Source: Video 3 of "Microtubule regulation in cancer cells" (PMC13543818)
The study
The author uses live-cell fluorescence imaging and computational tracking of growing microtubule ends to compare microtubule behaviour in dividing and non-dividing cells, across breast cell lines, MYC-overexpressing cells and drug-treated cancer cells.

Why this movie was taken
It belongs to the set on HBL-100 cells, a line established from human breast epithelium that immortalized spontaneously and expresses the simian virus 40 (SV40) large T antigen. No drug treatment is mentioned. The single grey channel shows EB1, a protein that binds transiently to growing microtubule plus ends and appears as small moving comets; the construct is probably EB1ΔC-2xEGFP, as for other cells in the paper, but this is not stated for this line. Comets mark growing ends, not whole microtubules. One field is shown, with a dividing cell containing a mitotic spindle at lower right and other cells around it. There are 120 frames. The paper gives half-second intervals for one minute for its organoid movies; the interval here is not stated. No clock or scale bar is visible.

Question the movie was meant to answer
How do the mitotic spindle and its growing microtubule ends behave over time in a dividing cell expressing SV40 large T antigen?

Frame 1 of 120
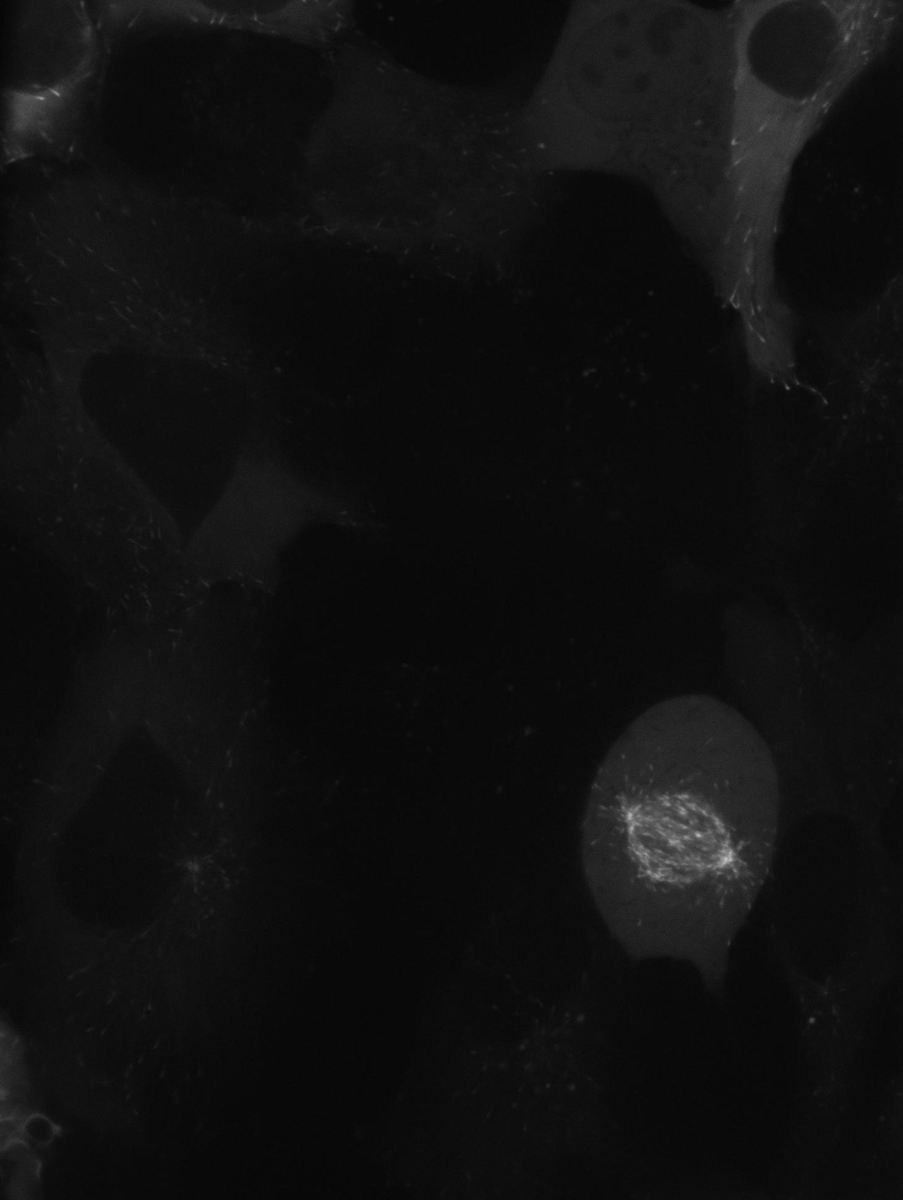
The dividing cell has built a bipolar spindle, the microtubule machine that captures chromosomes and later pulls sister chromatids apart. EB1 recognises the freshly added, GTP-like tubulin at growing plus ends and leaves as that lattice matures, so each comet marks a microtubule while it grows. Comets are densely packed between two focused poles, and scattered comets outside them mark astral growth, some of it reaching the nearby lateral cortex. There, in other cells, dynein pulls on astral microtubules to position the spindle.

The half-spindles are not separated, so the cell is before anaphase, probably in late prometaphase or metaphase; chromosomes are unlabelled, so their alignment cannot be judged. The spindle lies across the cell's shorter dimension, and the cell is incompletely rounded, still tapering into an extension at one end. Diffuse signal filling the cytoplasm is unbound EB1.

Neighbouring interphase cells have sparser comets, some around an apparent centrosome, and most keep nuclei that exclude EB1. One neighbour instead carries EB1 signal in its nucleus at about the cytoplasmic level, with dark nucleoli. Expression varies between cells.

SV40 large T inactivates p53 and Rb, and has been reported in other work to bind the checkpoint kinase Bub1 and promote mitotic errors. The movie asks whether this spindle holds its two poles, position and growth over time.

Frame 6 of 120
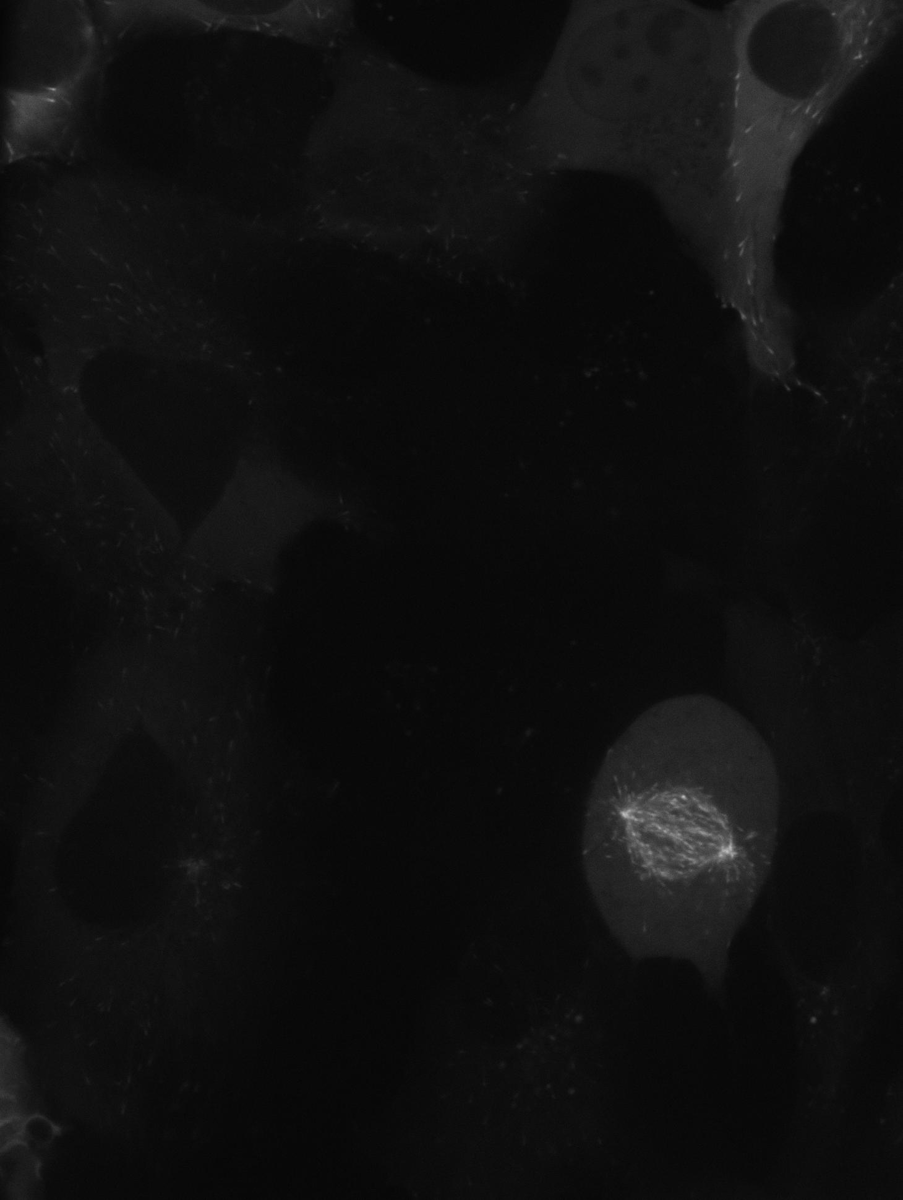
The spindle keeps its bipolar form while the microtubule ends inside it turn over. Individual comets have changed position or been replaced within five frames, yet both poles and the barrel between them persist, as expected of a structure held in steady state by continual nucleation, growth and shrinkage.

The dimmer of the two poles now gathers EB1 into a tighter point about as bright as its partner, with a fan of astral comets, and moves slightly nearer its side cortex. Probably more ends are starting there, or motors such as dynein with NuMA are focusing the minus ends, although a slight tilt of that pole into focus would look the same.

The whole spindle has also edged toward the broad end of the cell, by about a twentieth of its length, while the cell outline stays put. The opposite pole moves a little more than the first, so the axis tips 2 to 3 degrees further across the cell. Astral comets reach the nearby cortex, so cortical pulling could cause this, but the shift is small. The half-spindles have not parted, so anaphase has not begun.

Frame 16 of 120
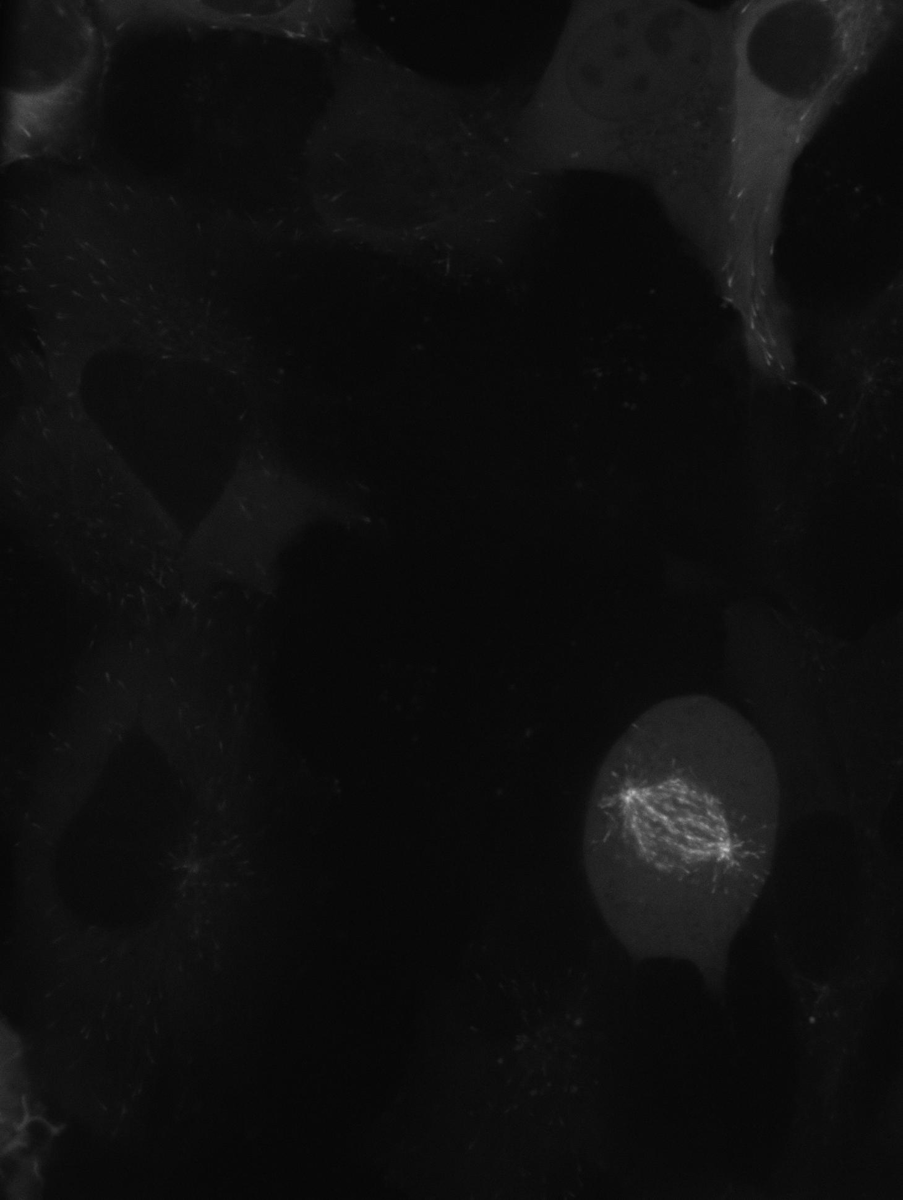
The spindle starts turning as a unit inside a cell that keeps its shape. It first finishes a slight tip further across the cell, then from about frame 11 the pole nearer the broad end swings toward that end, slowly at first and faster in the last few frames, while the opposite pole barely moves. The spindle axis ends tilted by roughly 10 degrees toward the cell's long axis. The small shift at frame 6 was therefore a separate slide with a slight tip the other way, and the rotation reverses that tip.

The distance between the poles is almost unchanged, which argues against anaphase elongation or a large tilt out of focus. Astral comets now fan more clearly from both poles, and some reach the cortex. That contact could let cortical dynein, anchored by NuMA and LGN in other cells, pull unevenly on the two asters. Microtubules pushing on the cortex could also turn the spindle, and EB1 does not show force. In many cells such rotation aligns division with the long axis; whether this spindle settles there or rocks back remains to be seen.

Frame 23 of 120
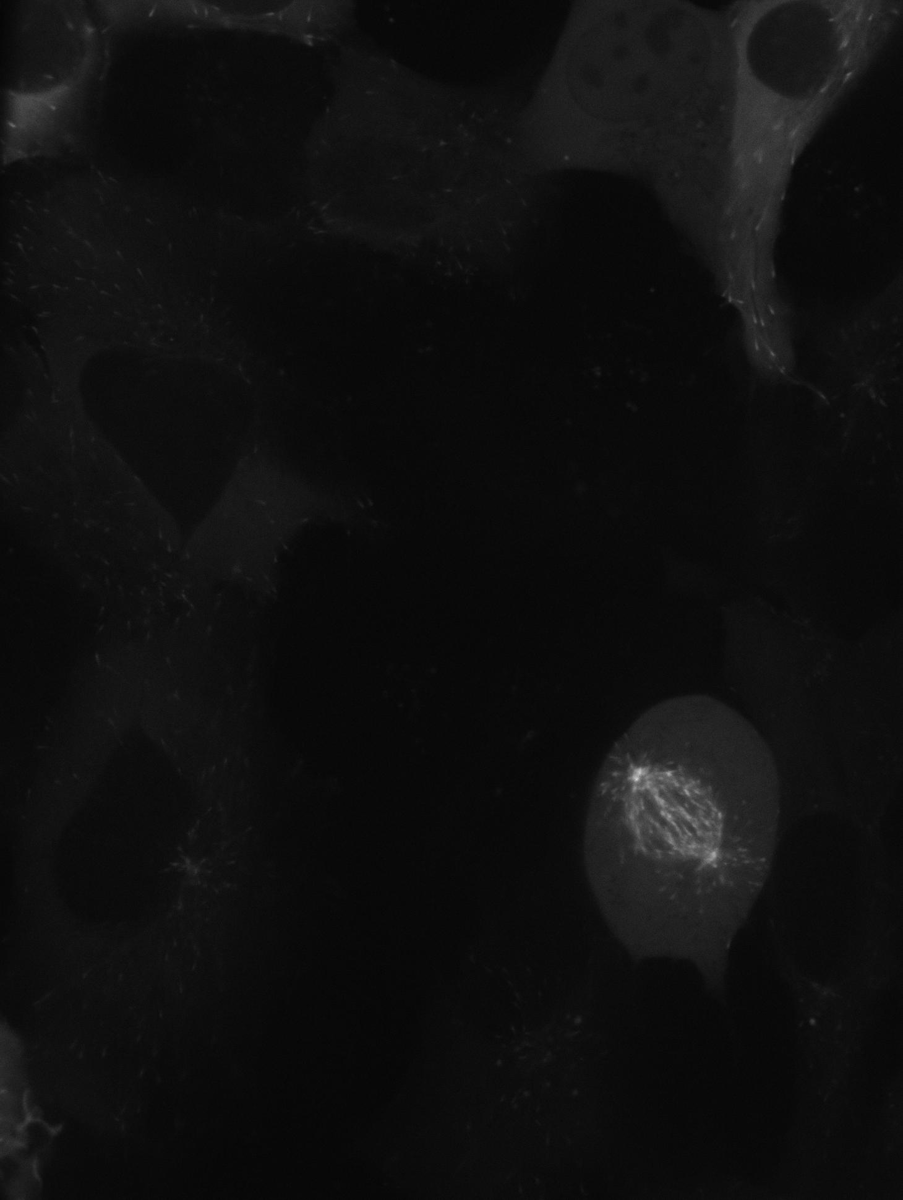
The spindle is now turning at both ends, about 18 degrees in seven frames at a steady rate, faster than before. The pole near the broad end slides along its neighbouring cortex, while the opposite pole, nearly still earlier, swings toward the tapering end and away from the cortex beside it. The first pole travels about one and a half times as far, so the spindle turns while its centre shifts a little toward the broad end. Pole spacing stays almost constant, with no sign of anaphase elongation.

Astral comets fan from both poles. Some span the widening gap to the cortex behind the retreating pole, so growth continues there as the pole leaves. The leading pole moves about 3% of the spindle's length per frame, roughly one and a half times as far as a typical astral comet advances. Steady pushing by growing ends alone would struggle to keep up, which favours dynein pulling on the leading side, though the release of bent microtubules could also give a fast push. The axis is moving closer to the cell's long axis without reaching it.

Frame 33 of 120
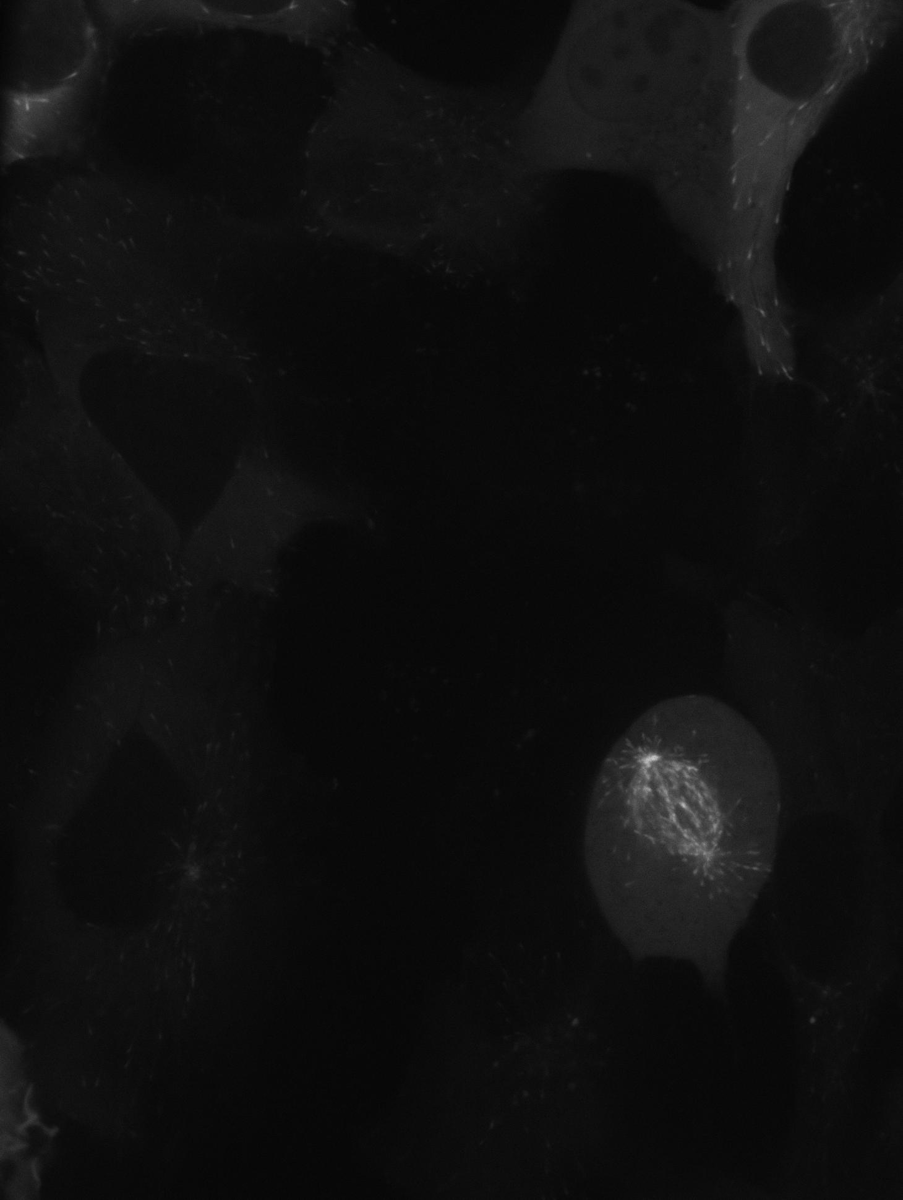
The spindle's rotation runs down to a near halt, with both poles slowing together. The axis turns another 11 to 13 degrees, mostly in the first half of the interval, then creeps. The pole near the broad end makes about two thirds of the movement, sliding along its cortex at a roughly constant distance. The pole nearer the tapering end finishes its swing away from the side cortex early and then almost stops.

The stalled pole sends a fan of long astral comets to its nearest cortex. Cortical dynein could be holding it there, with pulls on opposite sides now closer to balance; a drop in force or growing drag would also slow the turn, and EB1 cannot separate these.

The axis still lies roughly 30 degrees from the cell's long axis, so slowing does not yet mean alignment. Pole spacing is nearly unchanged and comets still fill the barrel, with no sign of anaphase elongation.

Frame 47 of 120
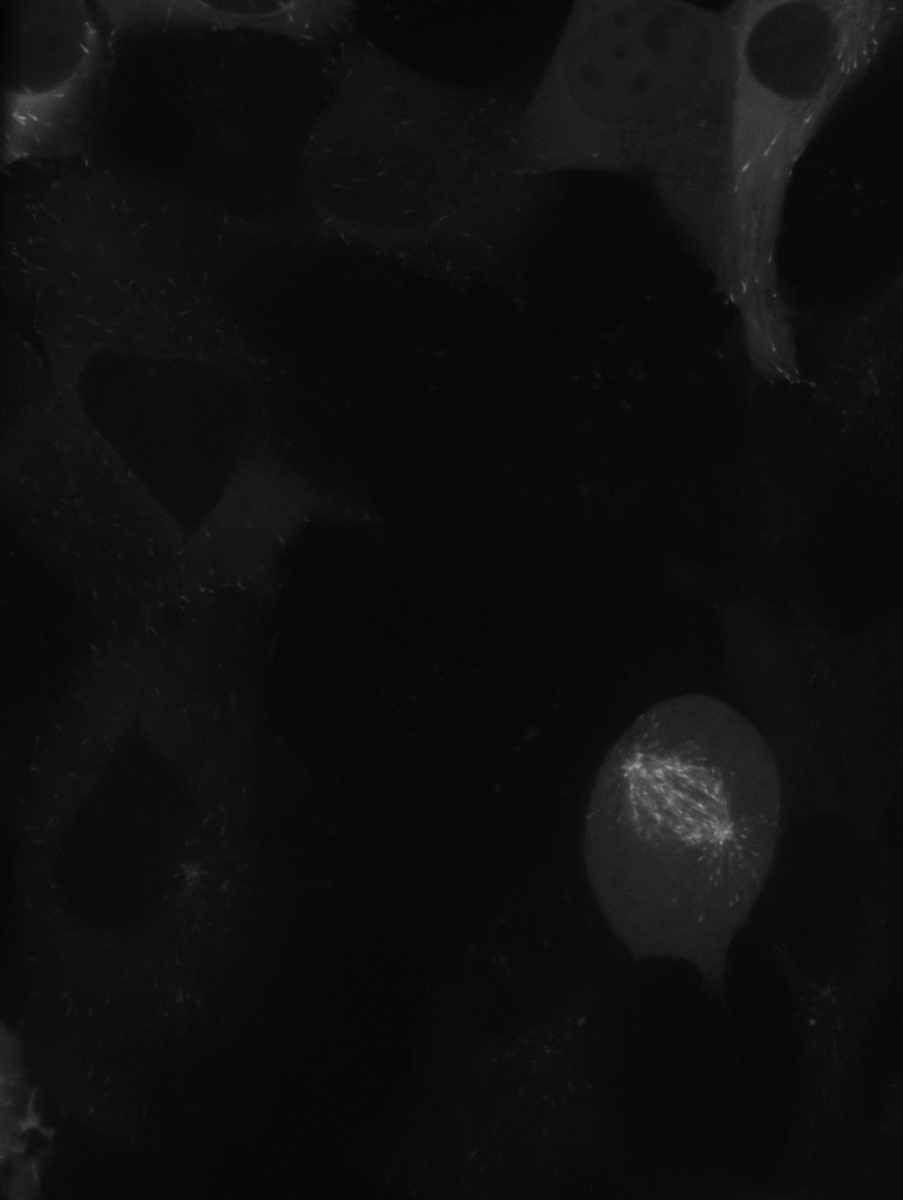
The spindle has reversed its rotation, swinging back away from the cell's long axis. It hesitates near its closest approach of about 30 degrees, then turns slowly and, from roughly frame 40, faster, ending near 54 degrees. That undoes more than half of the earlier turn. The slowing I described at frame 33 was a turning point rather than an approach to stable alignment.

Both poles move closer to opposite side cortices, and the pole nearer the tapering end, almost still before, now travels farther. It moves toward the cortex its long astral comets had been reaching, which fits a shift in the balance of cortical dynein pulling. Astral comets also spread into the space behind it, toward the tapering end, so microtubule pushing remains possible.

Such rocking is known in other cells when opposing cortical forces compete. Pole spacing is unchanged and comets still fill the barrel, so there is no sign of anaphase; nor can this one cell tie the rocking to large T.

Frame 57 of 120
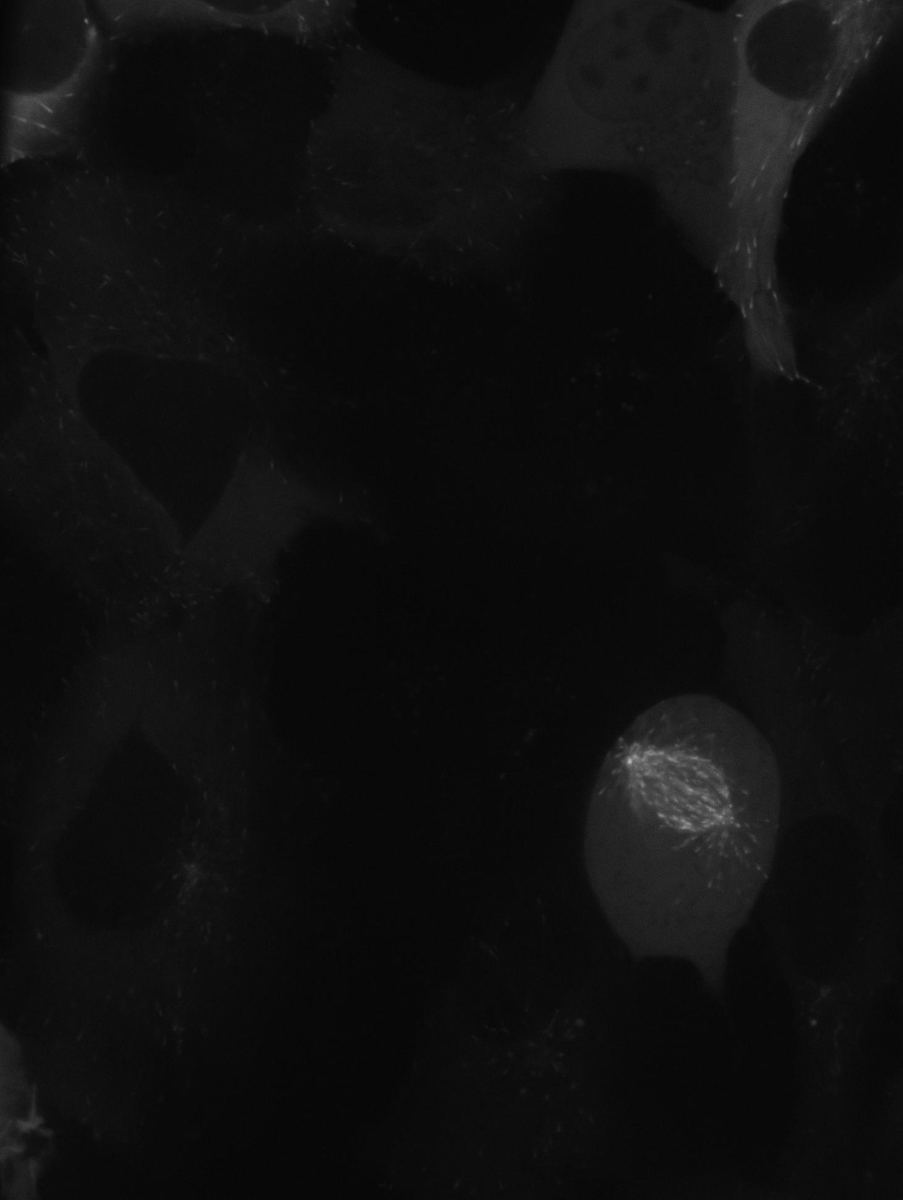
The backward swing runs down, and the spindle moves deeper into the broad end of the cell. Its axis turns about 6 more degrees, nearly all by frame 50, then holds near 60 degrees from the cell's long axis. Meanwhile the spindle centre shifts away from the tapering end, mainly because the pole on that side moves up along its cortex; the opposite pole edges closer to its own cortex.

That second pole now sits close enough for short astral comets to touch the cortex, while its partner keeps a longer fan, one comet ending at the side cortex. Short-range dynein pulling near the broad end could draw the spindle there, or microtubules growing into the larger cytoplasm could push it. Moving away from that larger volume fits poorly with simple centring by pulls that strengthen with microtubule length.

Pole spacing is unchanged and the barrel remains continuous, so anaphase has not begun. Whether this orientation is a stable rest or another turning point is still open.

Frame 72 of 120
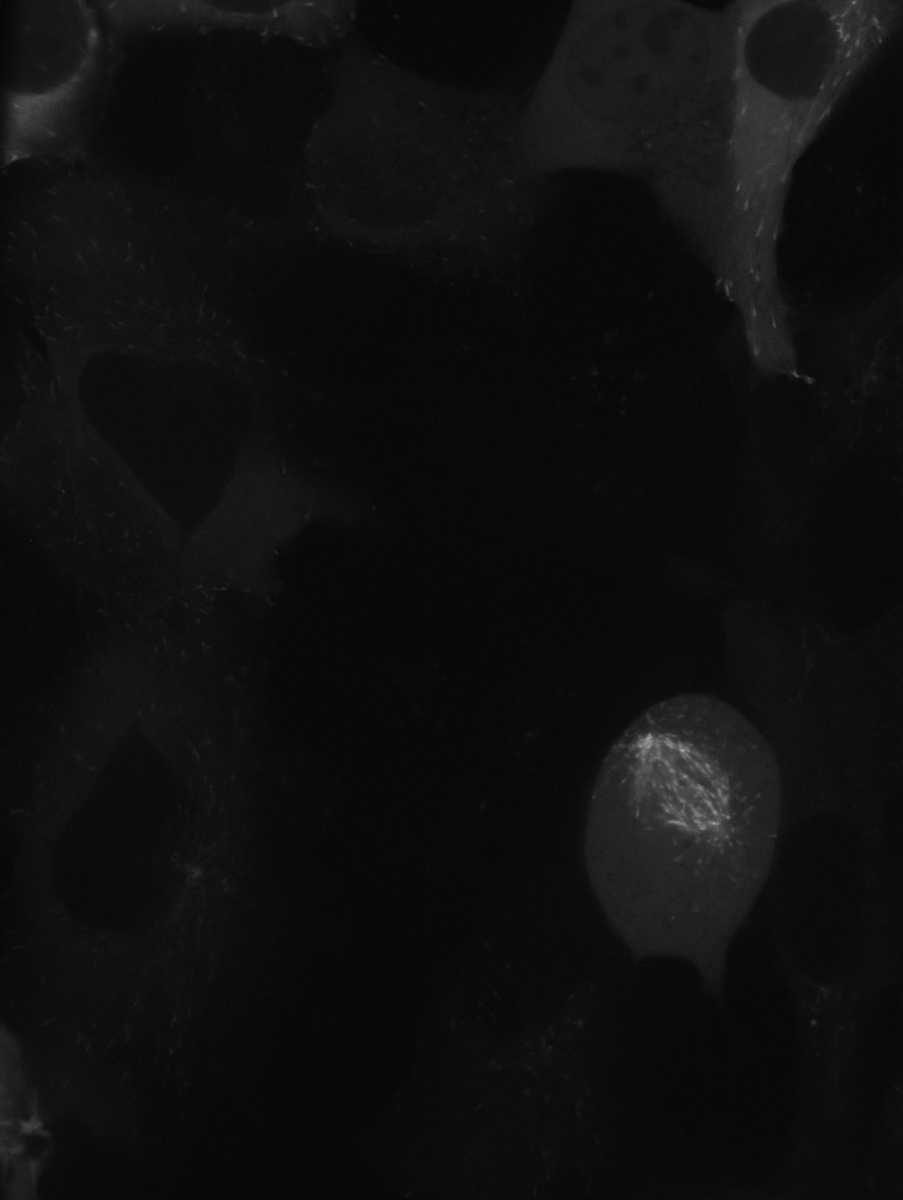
The spindle is turning toward the cell's long axis again, so the pause near 60 degrees was another turning point rather than a stable rest. Its axis swings back roughly 15 to 20 degrees, to about 40 degrees from the long axis. The turn is quickest at the very start, around frames 58 to 61, when it reaches most of the speed of the first rotation; it then fades steadily and has nearly stopped by frame 72.

The pole in the broad end does most of the work, sliding along its cortex toward the rounded tip, while its partner shifts slightly toward the tapering end. Astral comets reach ahead of the leading pole and also trail to the side cortex behind it, so dynein could pull from in front or growing microtubules could push from behind. A repeated swing fits opposing forces that keep trading dominance.

Pole spacing has barely changed, and comets still run between the poles, with no sign of anaphase. The barrel looks more open along one side and the second pole less tightly focused, possibly from slight tilt rather than a loss of microtubule growth.

